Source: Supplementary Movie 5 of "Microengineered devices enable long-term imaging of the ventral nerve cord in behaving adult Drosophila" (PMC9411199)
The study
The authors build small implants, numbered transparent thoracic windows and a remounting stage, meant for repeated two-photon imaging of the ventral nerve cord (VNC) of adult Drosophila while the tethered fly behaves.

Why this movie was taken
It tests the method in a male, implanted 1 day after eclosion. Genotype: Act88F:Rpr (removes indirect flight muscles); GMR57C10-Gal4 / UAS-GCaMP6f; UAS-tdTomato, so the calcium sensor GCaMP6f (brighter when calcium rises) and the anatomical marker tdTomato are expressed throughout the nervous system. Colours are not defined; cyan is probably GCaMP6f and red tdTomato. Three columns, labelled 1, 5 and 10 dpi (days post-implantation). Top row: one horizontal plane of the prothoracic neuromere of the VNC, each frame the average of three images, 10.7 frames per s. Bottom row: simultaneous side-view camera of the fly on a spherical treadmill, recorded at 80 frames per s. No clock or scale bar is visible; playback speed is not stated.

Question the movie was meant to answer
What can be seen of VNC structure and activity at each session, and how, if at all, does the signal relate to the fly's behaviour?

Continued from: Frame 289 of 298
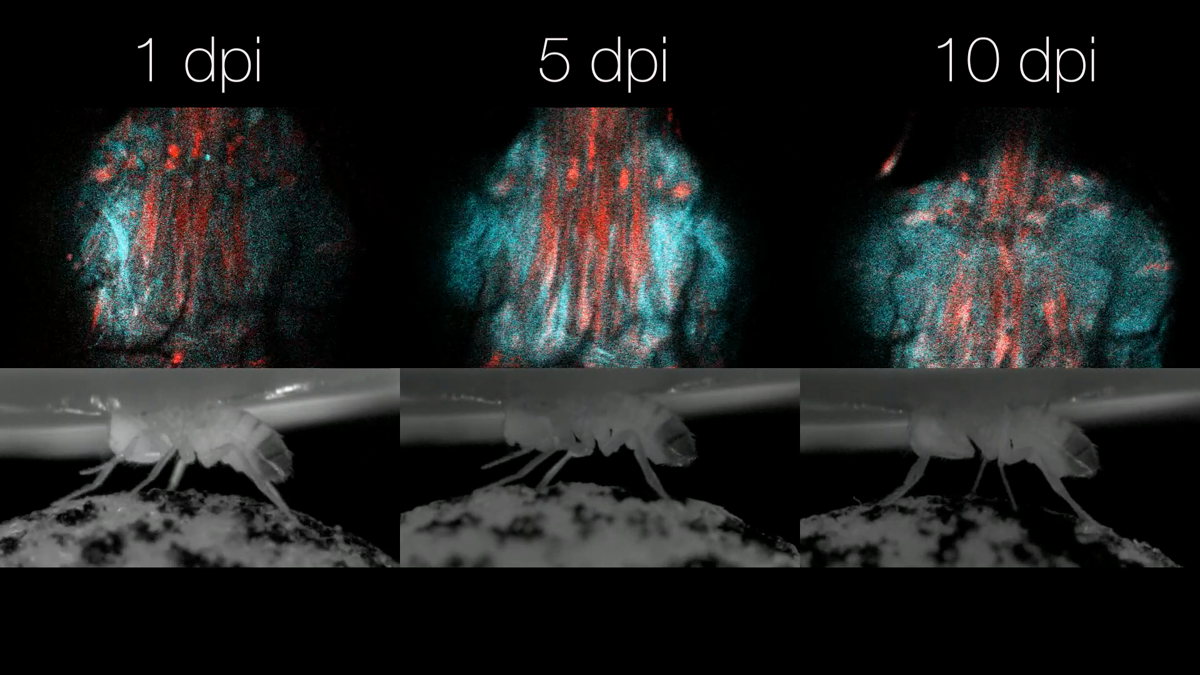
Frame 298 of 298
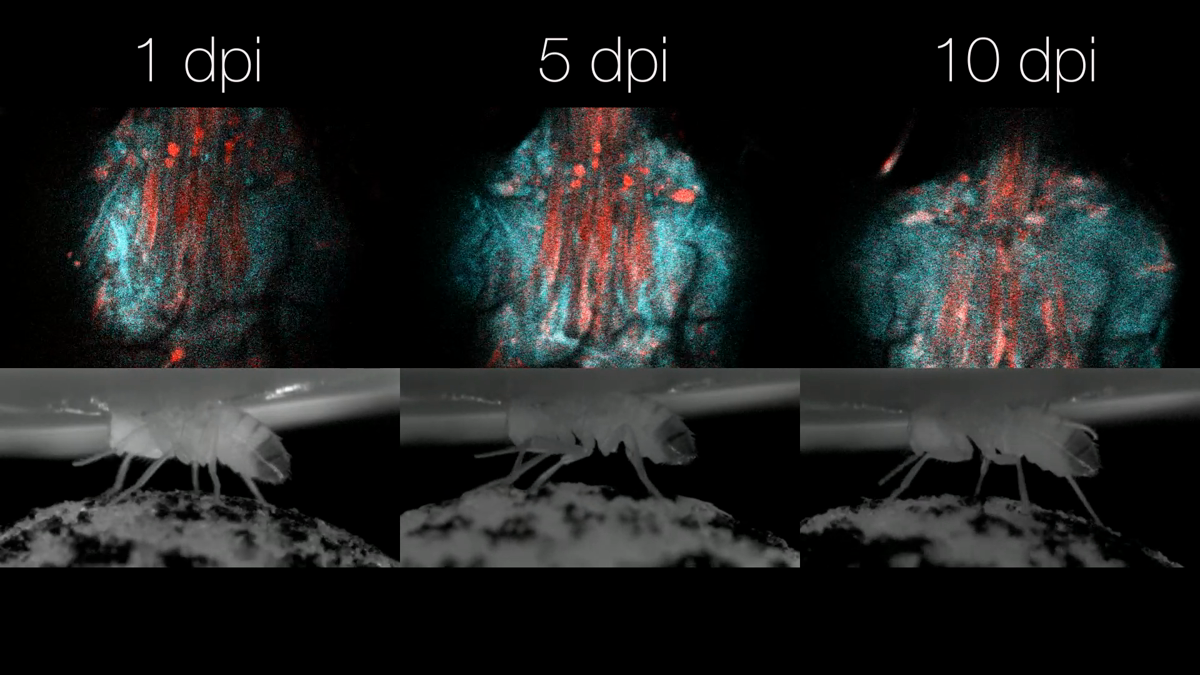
At 5 dpi the cord returns toward its familiar view in stages, undoing part of the bilateral brightening noted at frame 289. The long parallel tdTomato tracts persist as the raised foreleg comes down. The anterior spots then re-form while forelegs lift again, and by the end oblique fibres reappear as the broad lateral bands weaken. The tdTomato pattern then closely matches an earlier view near frame 181, yet GCaMP6f is more than a quarter brighter and tdTomato is not. Displacement explains the reshaping, but calcium has probably stayed raised since the fly stopped walking and began lifting its forelegs.

At 1 dpi the fibrous GCaMP6f streak softens early and stays broad when a foreleg next reaches forward, so the foreleg coincidence at frame 289 does not recur. At 10 dpi a hind leg stretches far back, then one rises behind the abdomen, while the tracts and GCaMP6f change little, staying brighter than in similar early views.

The prothoracic neuromere thus keeps recognisable anatomy and GCaMP6f signal through 10 dpi, in a fly that still steps. Fast flicker in these views is mostly tissue movement. The slower GCaMP6f changes at 5 and 10 dpi survive comparison with tdTomato-matched views, so the tissue still responds, though single leg movements cannot be read out.

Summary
The prothoracic neuromere combines descending commands with leg sensory input to drive the forelegs. With nearly all neurons labelled, the signal assumed to be GCaMP6f pools many cell types, while tdTomato separates calcium change from tissue movement. Each session keeps midline tracts with neuropil beside them, and the fly steps in all three. At 10 dpi GCaMP6f first fades anteriorly as the fly stands and starts to walk (frames 1–46), rises broadly during vigorous stepping (60–96), is lowest when it pauses and lifts a hind leg (158–172), and rises again when it raises both forelegs and later steps hard (219–245, 270–290). tdTomato pattern stays nearly fixed until about frame 180. At 5 dpi the cord shifts most, with grooming, abdominal bending and other causes (83–105, 189–203, 231–245). From about frame 200, posterior GCaMP6f stays high as the fly repeatedly lifts its forelegs, from 247 on a nearly still ball. At 1 dpi a one-sided band persists and flickers together with tdTomato. The movie holds 106 distinct images at 10.7 per s, about 10 s if they are consecutive.

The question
The movie largely answers this. VNC structure and fluorescence stay recognisable in a moving fly at all three sessions (frames 1, 127, 298). Fast signal changes are mostly cord movement, but slower ones are not. At 10 dpi GCaMP6f is about 20 percent higher in stepping (77–96) than in the pause (161–178), although the tdTomato images are almost identical. At 5 dpi it is 28 percent higher at frame 298 than in the matching view at 181, with tdTomato unchanged. The signal therefore varies with behavioural state: it is higher with vigorous stepping at 10 dpi and with foreleg lifting at 5 and perhaps 10 dpi. No single step or reach has its own signature, and at 1 dpi no behaviour-linked signal separates from focus. The relation rests on a few slow bouts in one fly, so it is correlation, and it cannot show that activity is unchanged across days.

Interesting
First, the 10 dpi anterior patches fall by about a quarter on both sides while the tdTomato pattern barely changes, as the fly passes from standing to walking (frames 1–46). A calcium fall is fairly certain; its source is not. It may be the end of descending or sensory drive that began before the recording. Imaging descending axons and foreleg sensory axons separately could test this.

Second, the 5 dpi cord revisits similar positions under different leg poses (frames 175, 181, 298). It may have preferred mechanical positions set by trunk tension or internal pressure. Recurrence is fairly certain, the cause is not. The cord moves less at 1 dpi; healing, implant contact or behaviour could explain that. Fast volumetric imaging with abdominal tracking in many implanted flies could test this.

Third, the 1 dpi GCaMP6f band is persistently one-sided (1–298). Tilt is the likeliest cause, since 5 dpi also becomes asymmetric as the cord shifts (197), but unilateral sustained calcium or early injury is possible. Matched volumes and a calcium-insensitive green control could separate these; in other moving animals, a paired activity-independent channel allows such correction (PMC9518861).

